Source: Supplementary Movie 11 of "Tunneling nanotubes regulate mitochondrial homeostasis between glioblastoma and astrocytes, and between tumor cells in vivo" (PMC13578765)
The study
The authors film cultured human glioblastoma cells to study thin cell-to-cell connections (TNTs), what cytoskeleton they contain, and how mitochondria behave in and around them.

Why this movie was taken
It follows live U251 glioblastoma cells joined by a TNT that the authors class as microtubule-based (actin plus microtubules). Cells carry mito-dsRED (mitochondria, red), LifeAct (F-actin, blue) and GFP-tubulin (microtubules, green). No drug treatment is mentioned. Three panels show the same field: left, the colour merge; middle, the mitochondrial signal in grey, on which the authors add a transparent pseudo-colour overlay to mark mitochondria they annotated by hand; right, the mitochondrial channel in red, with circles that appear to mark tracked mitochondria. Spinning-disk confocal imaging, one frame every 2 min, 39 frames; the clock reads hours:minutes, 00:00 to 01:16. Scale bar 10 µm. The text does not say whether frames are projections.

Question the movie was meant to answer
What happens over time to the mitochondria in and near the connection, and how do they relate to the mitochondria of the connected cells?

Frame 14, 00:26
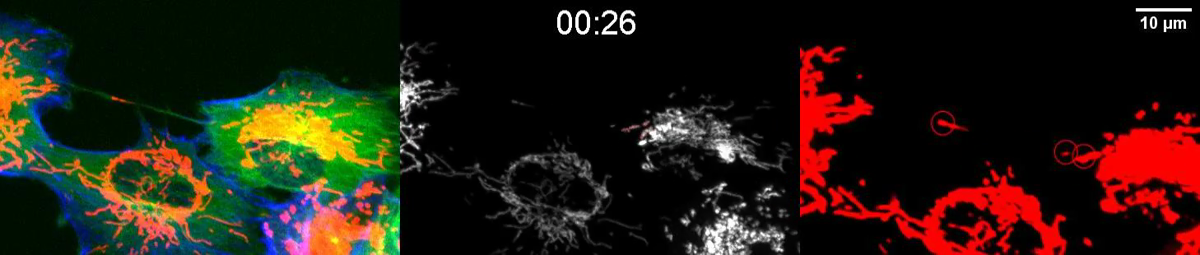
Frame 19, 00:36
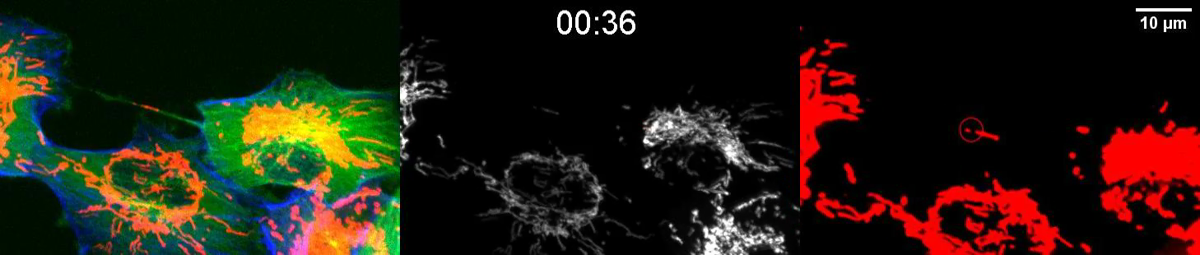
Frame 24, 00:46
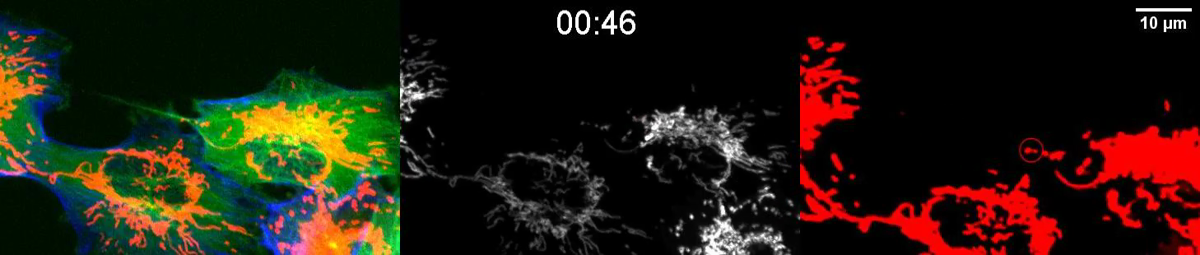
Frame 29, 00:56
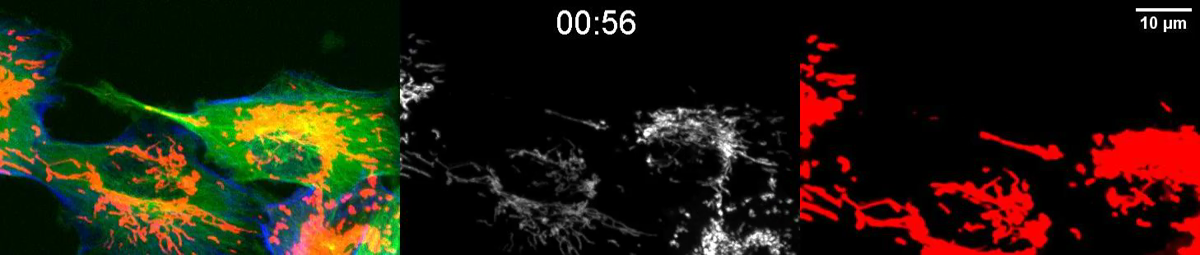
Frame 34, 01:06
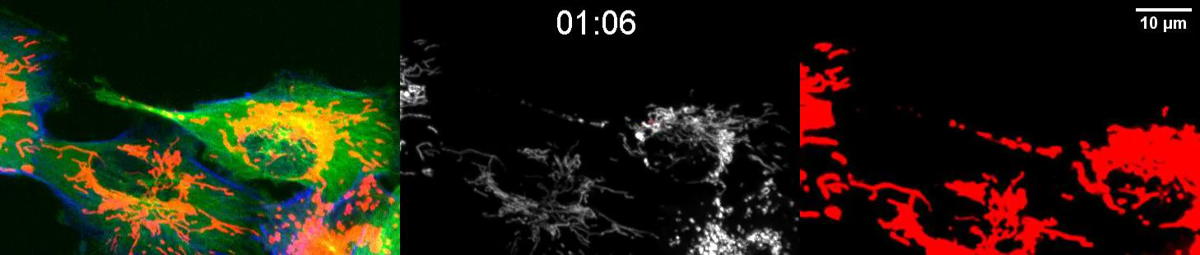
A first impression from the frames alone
Net mitochondrial direction changes from inward delivery to outward extension when the neighbour's tubulin-filled process grows. Frames: up to 00:46 all tracked mitochondria make net progress toward the neighbour. From 00:48 to 00:56 tubulin in that half of the bridge rises, the line widens, and mitochondria extend outward into it. Inference: if the neighbour's microtubules point plus-end outward, early delivery would be dynein-like and the later extension kinesin-like or coupled to growing tips, so one track would support both directions in turn. Alternatively, the widening is cytoplasm flowing into a protrusion with unpolymerised GFP-tubulin, carrying mitochondria passively. Motors and microtubule polarity are not imaged.

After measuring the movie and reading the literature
Receiving cell grows back along emptied bridge
In one pair of brain-tumour cells, after mitochondria crept into the receiving cell along a thin bridge, that cell pushed a thick arm rich in microtubule protein back along the same line, with mitochondria (possibly its own) spreading into it.

What is missing comes first. Whose mitochondria move outward, whether the bridge stays continuous, and what moves anything cannot be tested here: all cells share one mitochondrial colour and there is no volume marker, membrane marker, EB3 or motor block. The sequence was seen once, in one cell pair, and in none of four other movies opened.

The sequence itself is real. Early, three of three linked mitochondria creep along a thin bridge into the tubulin-rich neighbour, 12-16 µm at 0.5-1.1 µm/min; 23 of 24 linked steps are inward and one is zero. It is not perfectly one-way: before sustained motion one mitochondrion sits still or drifts slightly outward, and a trailing one oscillates by about 1 µm. Late, the leading edge of mitochondria spreads 12 µm the other way in 14 min, with one backward step in seven.

The bridge changes too. During delivery it loses nearly all its LifeAct and most of its tubulin, and its far end is close to background by frames 23-24. The neighbour then extends a broader arm with a frayed tip along the same line. The outer segment widens from 0.5-0.9 to 1.2-2.4 µm, and tubulin there, mitochondria masked, rises about eightfold while tubulin in the neighbour's body stays flat. Base tubulin begins to recover while the last mitochondrion still moves inward, and is similar during that motion and at the turn, so tubulin level alone does not set direction in this event.

Mitochondria at the base of the arm are contiguous with the neighbour's network. I infer that most are its own, in its own protrusion. One delivered mitochondrion arrives just then and could have turned round. After frame 32 the front stalls and creeps back, so the spread is brief.

The motor reading is untested. Tubulin and mitochondria rise with no resolvable lag, which fits bulk advance, microtubule growth with kinesin entry, or both. LifeAct also rises, though less than tubulin. TNT microtubules of mixed polarity are reported, and dynein block did not slow mitochondria in lymphoma TNTs, so calling the inward phase dynein-like is unsafe.

In movie 8 a weak tubulin rise follows delivery, within earlier noise in part, and no mitochondria follow. Movie 12's bridge disappears. The paper uses this movie only for fusion; the review-file figure stops at 32 min, and the published figures could not be opened.

Nearest opened result: mitochondria advancing with the cytoskeleton of growing neurites. Left as new is only the order of events in one cell pair.

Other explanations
1. First reader's motor switch on one uniform track, dynein-like then kinesin-like (about 12%). For: mitochondria enter as tubulin rises; 0 of 24 linked steps are outward before the turn, so its refuting condition (reversals equally common before 00:46) is not met. Against: probably different mitochondria make the two moves; the structure changes; no polarity or motor data. Inward speeds of 9-19 nm/s are far below unloaded motor speed (established knowledge) but typical of TNTs in this paper (median maximum 16.2 nm/s), whose authors infer active transport from MSD, so speed does not exclude motors. 
2. Bulk advance of cytoplasm or cytoskeleton carrying mitochondria (about 45%; a mechanism within the best explanation). For: near-zero lag, width rises, LifeAct rises (110-140 px 43 to 96; 140-170 px 45 to 151) as the field fades 36 to 27. Against pure volume gain: tubulin/LifeAct ratio rises 2.4 to 11 at 110-140 px; LifeAct is not a volume marker, so only suggestive. 
3. Microtubule growth with kinesin-driven entry (about 35% as mechanism; overlaps with 2). For: tubulin enrichment; front advance of about 2-3 µm/min, within MT growth rates. Against: filaments not resolved; 2-min sampling. 
4. Inward phase partly the tube being withdrawn into the neighbour (about 35%). For: the actin-bright zone recedes the same way over the same minutes. Against: A, B and C move at different speeds. 
5. Same tube, never broken, re-expanded by the neighbour (about 25%). For: faint line persists. Against: near-empty far end, frayed receding tip. 
6. Focus, bleaching or display artefact (under 5%): z-stacks cover the cell volume; body tubulin is flat. Whether the frames are projections is not stated.

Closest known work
Nearest: PMC5544698 (opened): in growing neurites docked mitochondria and microtubules advance in bulk at similar speed (18 and 13 µm/h). Same: mitochondria advance with the cytoskeleton of an elongating process. Differs: neurons; here the front averages 53 µm/h; speckles not resolved. 
PMC13232226 (opened): preprint; mixed-polarity microtubules within individual TNTs, EB1 comets, bidirectional lysosome transport. Differs: lysosomes; no sequential outgrowth in the passages read. 
PMC11011538 (opened): B-lymphoma TNTs carry mitochondria both ways at about 28 nm/s, slowed by kinesin or myosin VI block, not by dynein block. Differs: not coupled to growth of one end. 
PMC4572865 (opened): EB3 comets enter MT-TNTs from one PC12 cell at 0.22 µm/s. Differs: mitochondria not linked to that entry. 
PMC6874589 (not opened, abstract): mitochondria-rich microtubule protrusions of fly stem cells. 
LEFT AS NEW: only the order of events in one cell pair - delivery along a thinning TNT, then a recipient arm with mitochondria along the same line.

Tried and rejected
Bleaching or display scaling (body tubulin flat, background fixed). Mitochondrial bleed-through into green (masked tubulin still rises about eightfold). Tubulin level as the switch (similar level during inward frames 21-24 and at the turn). Lag analysis to separate cause from co-transport: zero lag at 2-min sampling, uninformative. Repeat in movie 8: doubtful tubulin rise, no mitochondria follow. Following C out again: it merges with base mitochondria at frames 24-26, so its identity is lost.

